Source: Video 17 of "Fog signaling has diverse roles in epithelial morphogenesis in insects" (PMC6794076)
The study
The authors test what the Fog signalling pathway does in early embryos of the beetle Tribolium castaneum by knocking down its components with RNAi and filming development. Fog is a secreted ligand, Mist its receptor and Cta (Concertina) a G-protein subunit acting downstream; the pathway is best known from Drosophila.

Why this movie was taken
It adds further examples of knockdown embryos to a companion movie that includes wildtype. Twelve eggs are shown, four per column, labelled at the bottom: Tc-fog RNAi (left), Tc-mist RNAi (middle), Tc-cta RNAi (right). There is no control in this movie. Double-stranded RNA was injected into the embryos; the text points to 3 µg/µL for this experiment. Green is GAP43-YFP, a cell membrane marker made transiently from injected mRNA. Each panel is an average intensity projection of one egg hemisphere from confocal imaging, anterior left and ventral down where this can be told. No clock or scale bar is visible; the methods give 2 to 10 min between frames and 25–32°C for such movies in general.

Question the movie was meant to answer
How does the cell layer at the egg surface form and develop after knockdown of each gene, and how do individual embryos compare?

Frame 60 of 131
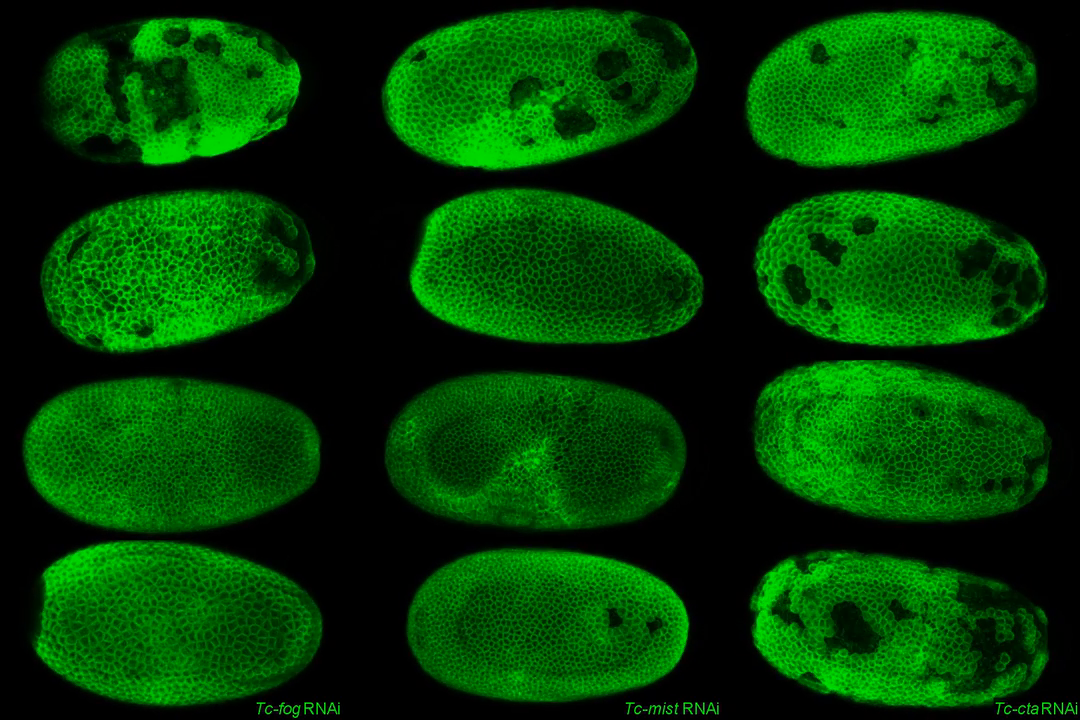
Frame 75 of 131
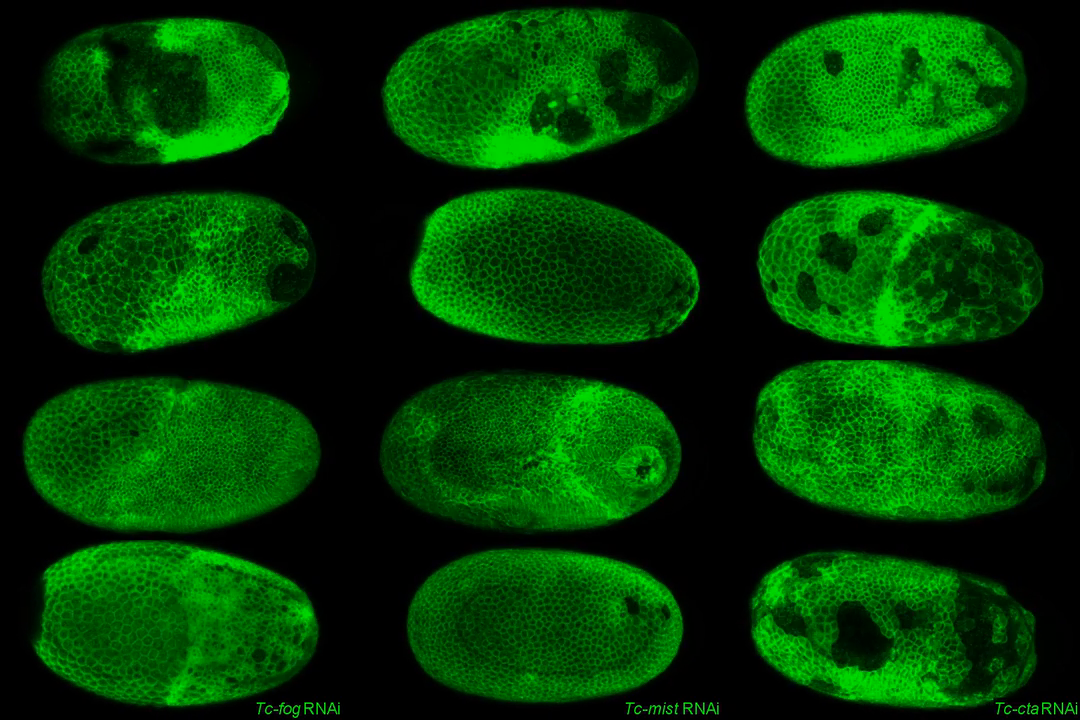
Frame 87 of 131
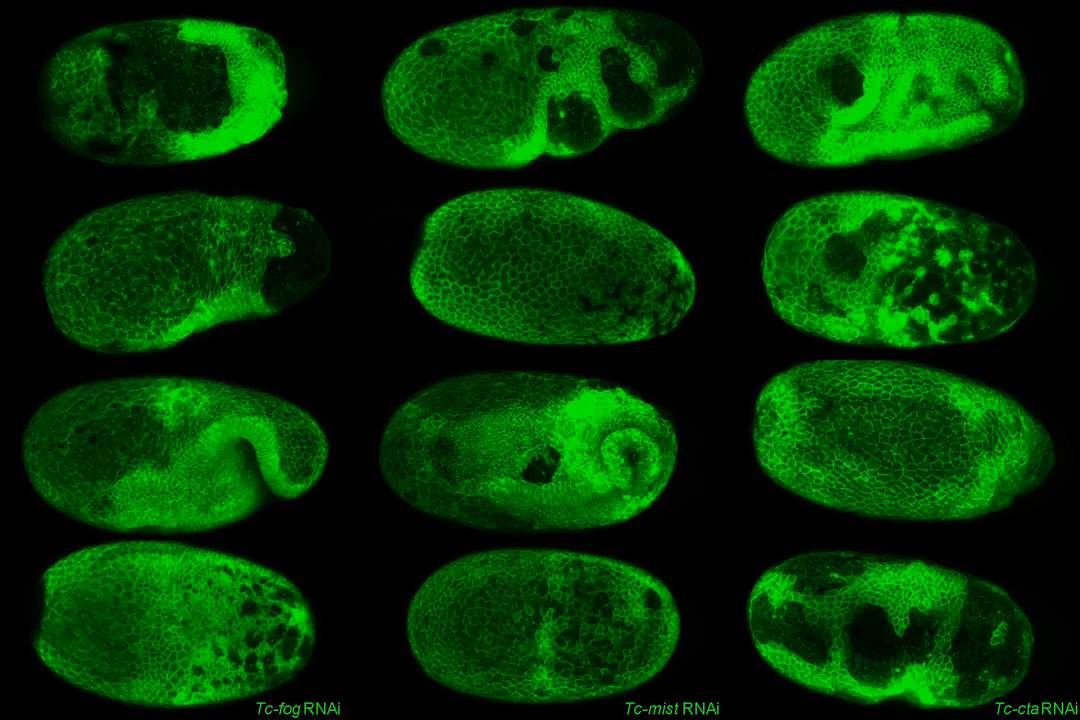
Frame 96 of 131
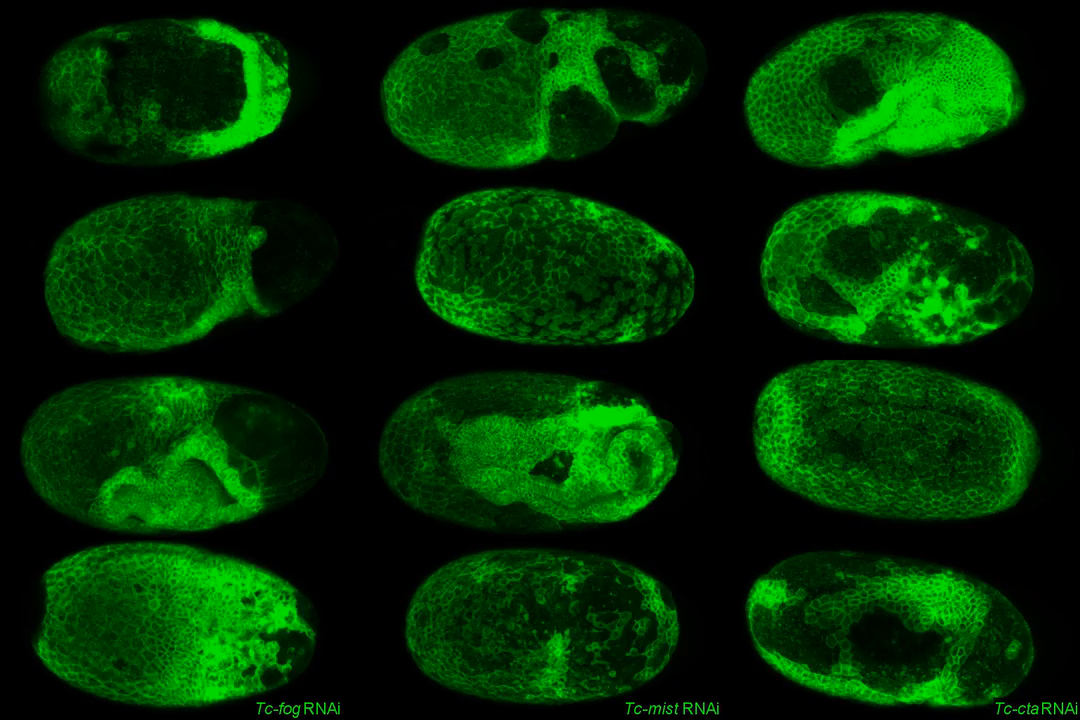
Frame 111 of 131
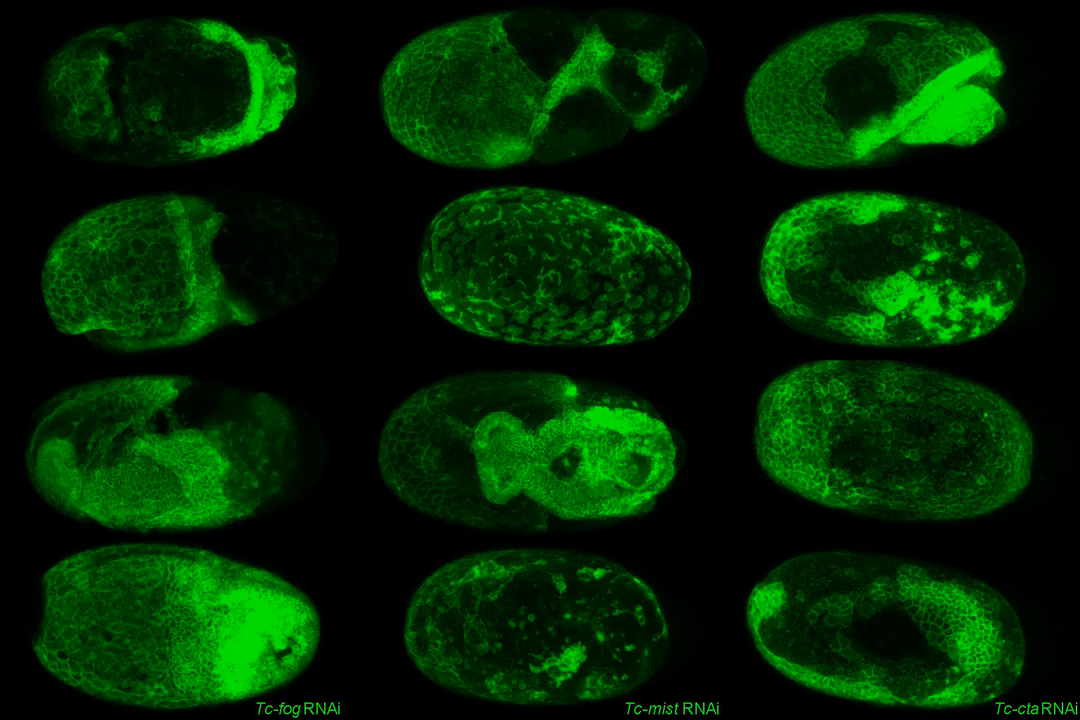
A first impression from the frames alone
The sheet disperses without tearing from its existing holes. Seen: two compact posterior holes stay nearly the same size from about frame 48 to 77. One is then lost or shrinks as a transverse band appears across mid-egg (81). Gaps then arise across the sheet (85-96) instead of spreading from the hole margins, and the old band is among the last coherent clusters. Inference: a tense sheet with weak points should tear from its holes, so a widespread loss of contacts or of basal anchoring fits better than crack growth. Notes treated holes as the weak points; this egg argues against that as the only route.

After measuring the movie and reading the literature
Beetle cell sheet breaks away from old holes
In one beetle egg with the Mist receptor knocked down, the surface cell sheet fell apart through many separate new gaps while a hole that was already there did not tear wider; why the gaps opened where they did is not settled.

The fourth Tc-mist egg makes a nearly continuous cell sheet with two compact posterior holes. In this egg they do not tear open: the larger swells until frame 69 and then contracts, and the other shrinks and slides over the limb. From frame 78 gaps appear elsewhere. By frame 90, 18 separate gaps make up 95% of the bare area at the standard threshold, 94% at a stricter one and 62% at a looser one. Within the posterior sheet they are no nearer the old hole than chance; against the whole sheet they are slightly nearer (P 0.03-0.06). The same measure in Tc-cta egg 1, which fails by hole widening, gives a separate share of only 1-7% at frames 78-93, and the Video 16 wildtype gives 0-2 gaps per frame. So the observation stands for this egg, with two corrections: only every third frame is a new image, and the posterior breaks up before the anterior.

How general is it? Three Tc-mist eggs were measured. This one is clear. The second has mostly separate gaps, but the early ones are often closer to its old holes than chance and by eye start beside them. The Video 16 egg is mixed: many separate gaps, but its old hole also grows. Of two Tc-cta eggs, neither qualifies. This does not support a statement about Tc-mist knockdown as a whole.

Why do the gaps open where they do? As the band forms, tissue behind it stretches and the old hole lies in apparent compression, which suggested tearing under local stretch. That idea needed to repeat, and it did not: axial strain marked new gap sites in 1 of 15 intervals over four eggs, area strain in 2 of 15, uncorrected. The anterior of this egg also stretched as much earlier without opening. The reader's alternative, loss of contacts or basal anchoring, is not shown either: a membrane marker in projection cannot separate weak adhesion, lost anchoring and cell death. Division is unlikely, since detected density falls. A hole that does not grow also does not exclude tension, because stretch need not reach it. I conclude weak cohesion failing at many contacts, trigger unknown.

The paper already reports disintegration as distinct from enlarging gaps, cites this movie for it, shows a Tc-mist example in Fig 10C, and proposes that Fog prevents or heals fractures. What is added is the position of the gaps in one egg and their order.

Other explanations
1. Loss of contacts or basal anchoring without a local mechanical trigger (the reader's reading), about 30%; it is a sub-case of weak cohesion. For: strain does not predict gaps in most intervals. Against: onset is regional, posterior, as the band forms.
2. Cell death or lysis first, about 25%. For: puncta, rounded cells, falling detected density, mean signal 75.5 to 24.3. Against: many cells keep sharp outlines as they separate at 84-93.
3. Tearing from old rims as the main route in this egg, about 5%. For: threshold 0.78 result and whole-sheet P 0.03-0.06. Against: posterior-only test, at most 1 gap within 12 px, and the native time points by eye. Holes on the far side are unseen. For Tc-mist egg 2 this rival is stronger: gaps at 81-90 are often nearer its old holes than chance (P 0.04-0.07 at 0.70), and by eye they start beside its posterior gaps.
4. Division, about 3%: density falls, but no nuclear marker.
5. Imaging or handling damage, about 5%: repeated frames do not change the order; the paper reports 10% defects in controls vs 70% in Tc-mist.

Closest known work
PMC6794076, the source (opened): nearest. Same embryos; already separates enlarging gaps from complete disintegration. Left as new: only that in this egg the gaps are not clustered at the old hole and that the posterior goes first. PMC7645651 (passages opened): tension in the wildtype Tribolium serosa measured by laser cuts; no sheet break-up in the passages read. PMC11274815 (searched inside for rupture, hole, detach, disintegration): nothing matching returned. Van der Zee 2015 (Innexin7a) and Muenster 2019 (attachment) are cited by papers read here but were not found in the open collection and not read.

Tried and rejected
My first explanation, tearing selected by local stretch, was lowered after it failed to repeat. The Video 16 counts of a check are withdrawn: that egg is about 1.5 times larger in pixels, so the detector over-called; a check resamples it. A ridge-and-distance detector under-called holes. Frame-to-frame new-gap counts at three thresholds mix new gaps with growth of recent ones, so gaps were tracked against the original holes. Whole-sheet null replaced by posterior-only null; both reported. Tc-cta egg 2 looked like fragmentation by eye, but its gap area stays mostly connected to old holes (separate share 0.06-0.35 at 78). Duplicate-egg check gave low correlations (0.22-0.46) without a positive control. Other searches (18-20, 26-29, 36) gave nothing closer.

